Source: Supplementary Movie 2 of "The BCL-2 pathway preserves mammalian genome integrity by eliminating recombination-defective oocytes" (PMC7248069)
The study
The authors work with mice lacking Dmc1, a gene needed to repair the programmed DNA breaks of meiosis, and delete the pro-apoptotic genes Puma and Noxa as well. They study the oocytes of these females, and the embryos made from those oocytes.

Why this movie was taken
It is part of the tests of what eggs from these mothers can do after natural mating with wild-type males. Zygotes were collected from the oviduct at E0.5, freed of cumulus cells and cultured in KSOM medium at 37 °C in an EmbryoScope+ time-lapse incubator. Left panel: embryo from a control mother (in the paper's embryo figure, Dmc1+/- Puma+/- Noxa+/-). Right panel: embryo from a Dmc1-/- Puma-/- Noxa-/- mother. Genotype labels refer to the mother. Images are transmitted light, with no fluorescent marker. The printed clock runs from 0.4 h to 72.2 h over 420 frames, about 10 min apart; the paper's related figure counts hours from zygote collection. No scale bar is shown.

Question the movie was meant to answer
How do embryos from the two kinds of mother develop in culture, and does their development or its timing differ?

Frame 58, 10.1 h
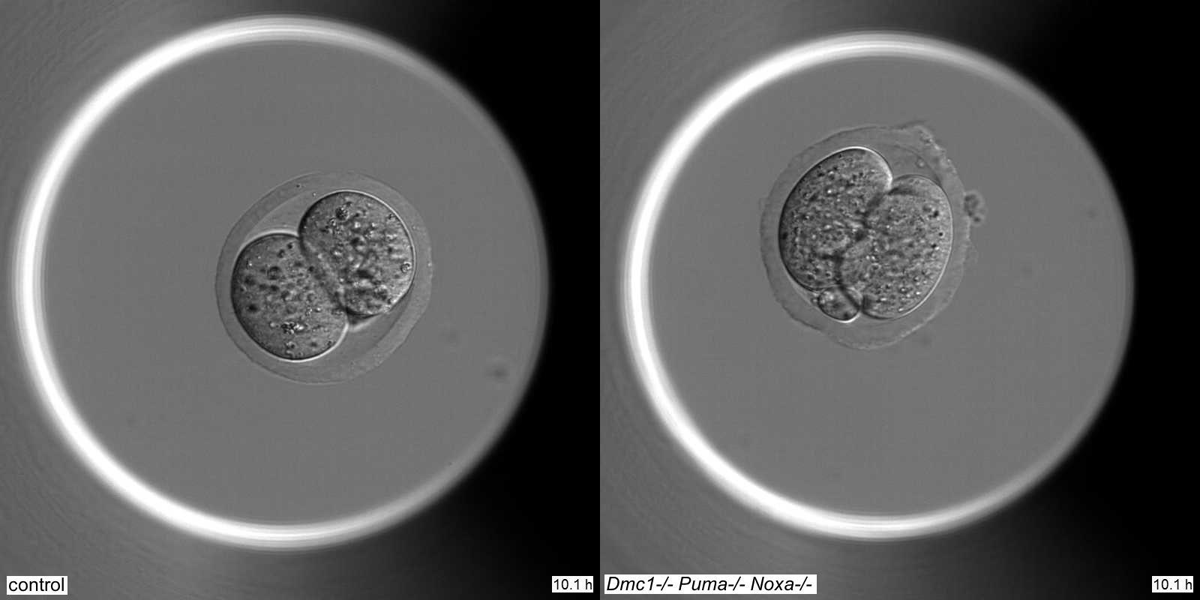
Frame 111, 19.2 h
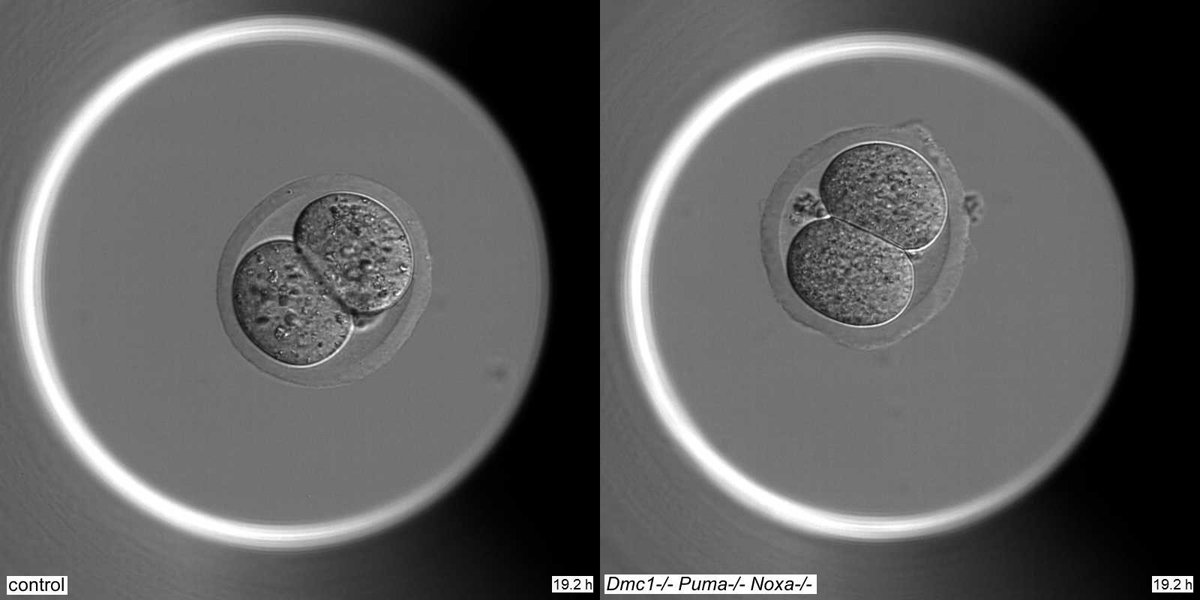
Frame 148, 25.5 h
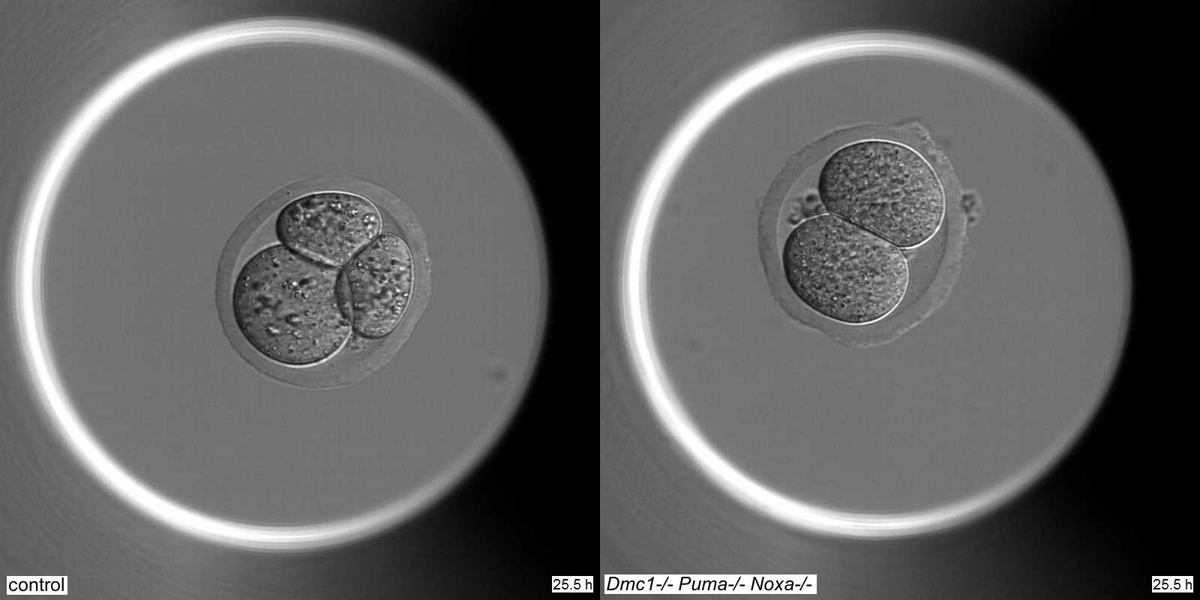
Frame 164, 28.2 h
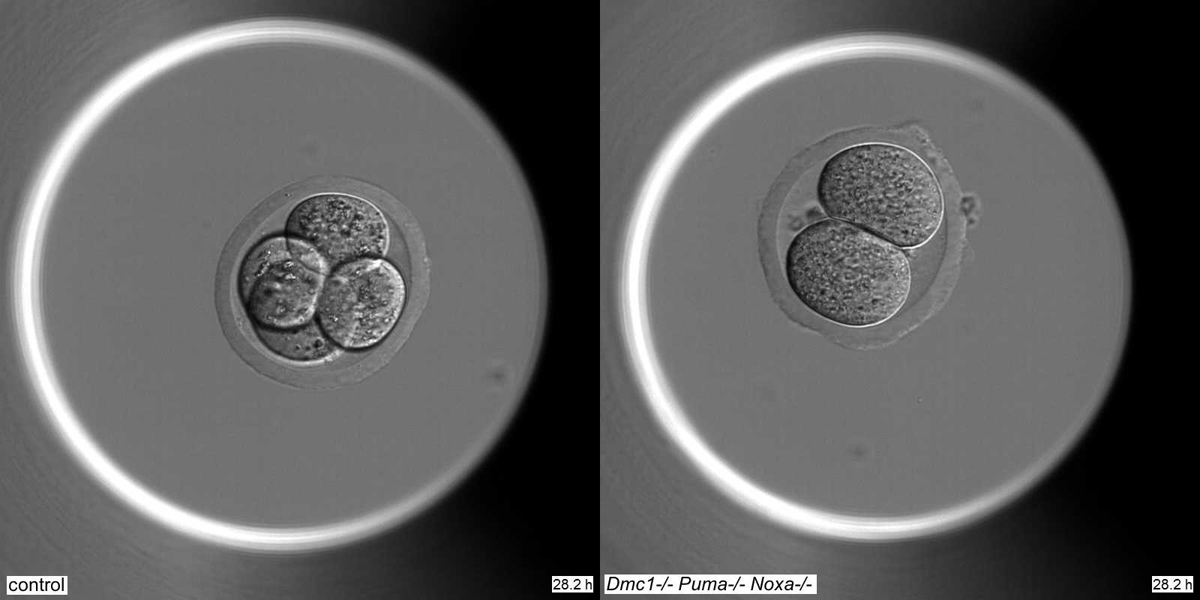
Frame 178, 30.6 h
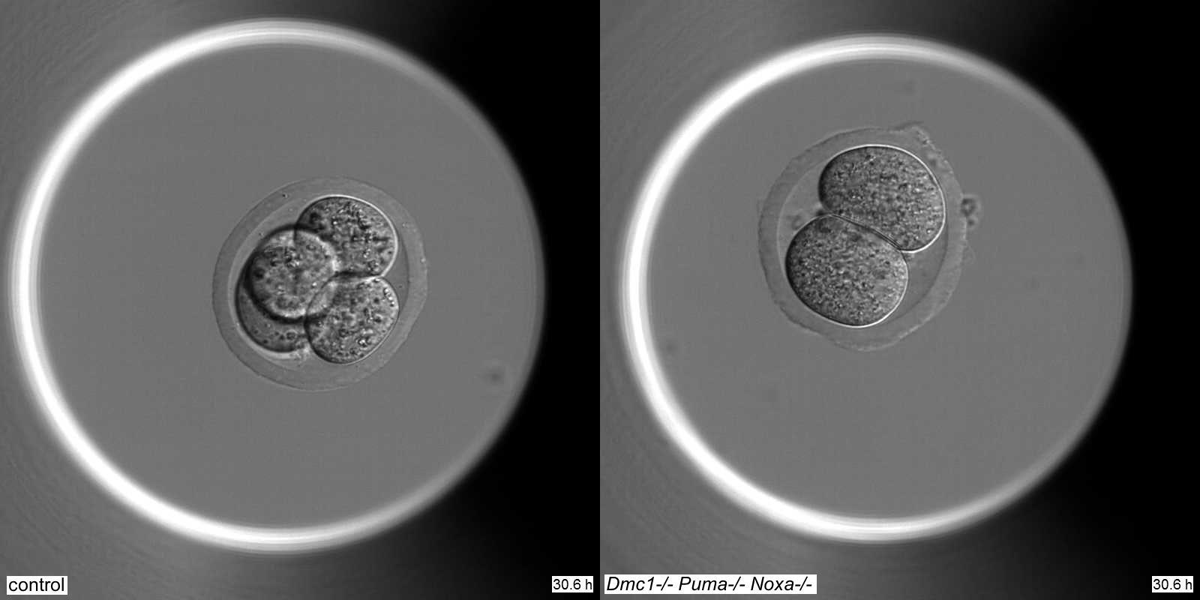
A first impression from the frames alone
One successful cleavage, then about 62 h as two intact cells. Seen: the embryo cleaves at 9.9-10.1 h and stays at two similar, smooth-edged blastomeres to 72.2 h. The control's two-cell stage lasts 21-22 h and it goes on to a blastocyst. Neither arrested cell shows a furrow, blebbing or fragmentation, and no central clearing like that before the first cleavage was noted again. Inference: maternal products support one mitosis, after which the cells probably stay in interphase. Failed genome activation, unrepaired DNA damage, aneuploidy or loss of the paternal genome could each do this. Established: the mouse genome is mainly activated at the two-cell stage, and early blastomeres respond poorly to damage by apoptosis, so intact survival need not come from the Puma/Noxa deletion. One embryo cannot show a genotype effect.

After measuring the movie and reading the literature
Embryo divides once, then stays two cells
One embryo from a recombination-defective mother divided once and then stayed as two intact cells for about 62 hours, as the paper itself reports and shows with what is evidently the same embryo.

What could not be tested comes first. The movie holds one embryo per maternal genotype and no marker, so it cannot show a genotype effect, a cause or the cell-cycle phase of the arrested cells. The informative control, embryos from Dmc1+/- Puma-/- Noxa-/- mothers, is not in the data I found.

What is seen is clear. In 1 of 1 embryo from the Dmc1-/- Puma-/- Noxa-/- mother, one cell becomes two at frame 58 (10.1 h), and both blastomeres are still whole and undivided at 72.2 h. The control cleaves at about 3.8 h, spends 21-22 h as two cells and forms a blastocyst. No frames are repeated. A frame-to-frame change signal stays at or below 8.22 in all 333 later intervals of the mutant, against control peaks of 14-16. However, it also crosses that level in 18 of 55 zygote intervals without division, so viewing the frames carries the claim.

Several measurements went against tidy readings. A drop in centre texture should mark mitosis, but it does not pick out the control's second division reliably, and the lower arrested cell dips late. A failed attempt at mitosis is therefore not excluded. I had written that both cells shrink; rim tracking moves only the upper cell's outer edge, so I withdraw that. The edges are lobed for about three hours before smoothing, and the polar body breaks up.

The paper states the finding outright: all embryos from these mothers arrested at two cells (legend: 37 zygotes, three females), and Fig. 4b prints what is evidently this embryo. It also supplies what the movie lacks. All 6 amplified mutant zygotes were heavily aneuploid, against none of 9 controls. Mutant blastomeres lie away from controls in the expression plot, with sisters together. Oocytes show univalents and scattered chromosomes in meiosis.

The best explanation is gross egg-derived aneuploidy with disordered embryonic expression, about 65%. Causation is inferred; the authors claim association. Against it, 66 of 231 mouse embryos with severe early segregation errors still made blastocysts, though their errors were milder and later in origin. Residual DNA damage is the main rival: maternal SMC3 loss gives cleavage, lesions and the same arrest. Failed genome activation alone can also do it. Intact survival says nothing about Puma and Noxa here.

The first reader described the embryo correctly, was cautious about cause and named the right missing control; 'probably interphase' is untested. The result is real, is the paper's own, and nothing in it is new.

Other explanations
1. Persisting or badly repaired DNA breaks. For: maternal Smc3 loss gives lesions, micronuclei and two-cell arrest. Against: break foci fall as prophase ends in these oocytes; canonical ATM/ATR checkpoints were not detected in Smc3 embryos. Damage in the arrested embryos was not among the data I found. About 22% as main cause; may add to aneuploidy.
2. Cytoplasmic egg defect in genome activation, without aneuploidy. For: maternal TDP-43 loss gives the same stop. Against: embryo-to-embryo differences with sisters alike fit differing karyotypes, though egg-to-egg quality could do this too. About 8%.
3. Culture-type two-cell block or one poor embryo. Against: text says control embryos continued and all mutant ones stopped. About 3%.
4. Loss of the paternal genome. Against: Fig. 4b outlines both pronuclei in what is evidently this embryo; fate after cleavage untested. About 2%.
5. Repeated frames: excluded.
Interphase or mitotic arrest: cannot tell; nuclei are not clear and the clearing test is too weak.
Intact survival: not evidence for or against Puma/Noxa. Two-cell apoptosis is disputed: CHK2-inhibited embryos scored 62% Annexin-V positive, but controls also 39%.

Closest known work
Nearest: PMC7248069 (source, opened): same embryo and same arrest. Nothing of the claimed finding is left as new.
PMC8722392 (opened at passages): maternal Smc3 loss. Same: first cleavage, then two-cell arrest tied to lesions and aneuploidy. Differs: meiotic segregation is accurate; errors arise in zygotic mitosis.
PMC10352294 (opened at passages): maternal TDP-43 loss. Same: two-cell arrest with faulty genome activation. Differs: transcription defect; arrested or fragmented embryos.
PMC6972754 (opened at passages): early mitotic segregation errors; 66 of 231 severe cases reach blastocyst. Differs: errors after fertilisation, less extensive; speaks against aneuploidy always arresting at two cells.
PMC7346029 (opened at passages): CHK2 inhibition. Differs: first cleavage usually fails (32.5% form two cells) with more Annexin-V signal.

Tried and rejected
Withdrawn from my first version: 'the cells shrink by a tenth'. Rim tracking shows inward movement of the upper cell's outer edge only; the lower cell is unchanged to 1 px, and drift correction had an outlier near frame 150. Also withdrawn: any reading of the clearing test as a negative, because the control's own minima do not mark its divisions and the lower mutant cell dips late.
Rejected: repeated frames; late division or blastomere fragmentation.
Failed methods: watershed split, off-centre discs and radial fits, ellipse extrapolation across the cell contact. The change signal has false positives, so direct viewing carries the claim. Longer post-cleavage ruffling than control: one embryo each, control rolling, not claimed.

